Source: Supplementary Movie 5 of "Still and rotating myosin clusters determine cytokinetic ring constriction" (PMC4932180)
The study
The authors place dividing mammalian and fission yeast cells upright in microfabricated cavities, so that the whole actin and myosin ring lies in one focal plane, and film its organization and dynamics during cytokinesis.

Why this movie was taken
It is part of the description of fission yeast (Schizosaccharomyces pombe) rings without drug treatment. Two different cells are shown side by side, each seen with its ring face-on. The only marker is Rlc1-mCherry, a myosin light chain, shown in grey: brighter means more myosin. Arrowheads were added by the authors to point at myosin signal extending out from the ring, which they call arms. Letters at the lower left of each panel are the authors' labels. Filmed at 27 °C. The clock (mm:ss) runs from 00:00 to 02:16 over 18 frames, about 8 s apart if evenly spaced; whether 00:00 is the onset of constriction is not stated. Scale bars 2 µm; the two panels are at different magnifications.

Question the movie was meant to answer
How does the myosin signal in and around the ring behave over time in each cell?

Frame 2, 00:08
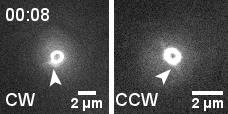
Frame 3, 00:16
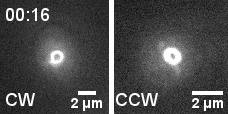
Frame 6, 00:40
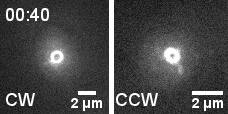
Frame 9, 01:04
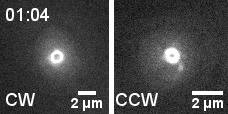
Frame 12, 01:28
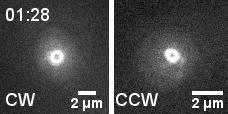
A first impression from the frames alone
Myosin arms travel around the ring in opposite directions in two untreated cells. Seen: in the CW cell, the spur or corner moves through intermediate positions by at least about 55° clockwise. In the CCW cell, the ring-side part of the arm moves almost 50° counter-clockwise. Rates are similar, about 20-30° per minute. Known: actin is a chiral filament, and a fixed molecular handedness would give the same sense when all cells are viewed from the same side. Inference: direction may be set by spontaneous symmetry breaking, for example a local imbalance in actin polarity, rather than by chirality. Alternatively, the cells stand in the cavities in opposite orientations. The authors' labels already imply both directions, so the open point is what sets direction.

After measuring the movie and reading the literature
Yeast ring arms swing either way, as published
Myosin strands sticking out of the closing division ring of fission yeast swing clockwise in one filmed cell and counter-clockwise in the other (1 of 2 each), but the authors already report this and two cells of unknown orientation cannot show what sets the direction.

Two things could not be tested: which end of each cell faces the microscope, and what moves the arms. The claim is therefore limited to motion, in 2 of 2 cells, one in each direction.

As a fission yeast ring closes, it trails strands of myosin outward, which the authors call arms. Just outside the ring, the left cell's arm goes from 222° to about 162°, clockwise, and the right cell's from 290° to about 332°, counter-clockwise. Shuffling the frames destroys these paths, a second method agrees, and drift is at most 1 pixel. The right ring keeps its outline fixed while its arm moves; the left is too round to tell. It is the base of the arm that moves: further out, the left arm shows no significant sweep, and although the outer part lags late in both cells, in the left cell it starts ahead.

Rates are less secure. Fig. 3f times what seems the same clockwise sequence at 176 s, against 128 s in the movie. At 0.1-0.4 µm/min, arms are several-fold slower than clusters in the ring, which speaks against arms simply being clusters seen outside it.

The headline is published. The movie legend and Fig. 3e,f say that arms rotate both ways in different cells; the text and Supplementary Fig. 10b report clusters going both ways within rings, and the model gives opposed moving clusters. The nearest independent paper, on expelled actomyosin bundles, marks a rotating bundle.

The first reader's inference, that direction is set by symmetry breaking rather than chirality, cannot be decided from two cells. Its premise is also weak: a flat ring between two equivalent daughters looks the same when turned over, so handedness alone would twist its two sides against each other rather than send all arms one way (inference). C. elegans shows both counter-rotating and net-rotating chiral flows.

Movie 1 gives a partial test, because a cell cannot turn over during filming. Scanning all 30 four-minute windows in three arm-bearing cells, 5 were robust: one cell swept clockwise, counter-clockwise, then clockwise; a second swept clockwise and weakly the other way; the third gave none. This hints that sense is not fixed per cell, but most windows show nothing, some follow ring collapse, and different arms may be involved.

The best reading, at about 65%, is that shed bundles are carried at their base by local ring motion of variable sense; passive swinging during uneven shrinkage is the main rival. Many arms in unsaturated images, with cell ends marked, would decide. The finding is real, published and of low interest.

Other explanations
1. Fixed handedness with cells standing opposite ways up (about 10%). For: orientation not given, n=2. Against: a cell does not turn over during a film, yet cell A in Movie 1 sweeps both ways (1 of 3 clearly, 1 weakly), though at 18 °C and in part after ring collapse; clusters go both ways within rings. Also, a ring between two equivalent daughters has no polar axis, so chirality alone predicts opposite motion of the two sides, not net rotation (inference).
2. Geometric swing: arms anchored on septum or membrane swing as the ring shrinks or peels unevenly (about 18%). For: slow speed, base moving more than outer part, late tip lag, CCW radius 8.9 to 5.9 px. Against: the CW ring hardly shrinks (6.7 to 6.3 px) yet its arm base sweeps about 60°. No anchor marker, so untested.
3. Series of unrelated arms, or sideways unzipping of one bundle (about 6%). For: blunt CW spur in frames 8 and 12, 8 s or longer sampling. Against: ordered small steps that shuffling destroys.
4. Drift, arrowheads, noise (<1%): excluded by centre tracking, arrow masking in the wide bands and shuffling.

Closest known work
PMC4932180 (opened, source): same cells, arms and opposite directions. Left over: arm angles and speeds, tip lag, and sense changes in Movie 1.
PMC5077295, eLife 2016 (opened by passages): nearest independent paper. Rlc1-containing actomyosin bundles are expelled from contracting S. japonicus and S. pombe rings; Fig. 1E marks rotations of an actin bundle; it cites Wollrab. Differs: mainly S. japonicus spheroplasts, expulsion mechanism; no test of direction in the passages read (figure not viewed).
PMC7394549, eLife 2020 (opened by passages): chiral counter-rotating and net-rotating flows in dividing C. elegans cells. Differs: animal cortex, flow in the two cell halves.
PMC4269833 (abstract opening only): chiral torques in the C. elegans cortex.

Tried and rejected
Net rotation per cell in Movie 1: cross-correlation at 0 to -3°. Hand-chosen Movie 1 windows: superseded by the all-window scan; in it, cell A's first counter-clockwise window (0) and cell B's clockwise window 40 failed the centre/band check, as did both nominally significant windows in cell C. Net cluster rotation in Movie 4: none in the mean. Second arm of the CCW cell as same-sense mover: not significant (p=0.4 and 0.27). Second feature of the CW cell as opposite mover: p=0.005 over frames 3-10, p=0.26 over 3-14, start chosen by eye; not relied on. Similar angular rates in the two cells: unsafe because of the clock disagreement. Consistent tip lag: fails early in the CW cell.

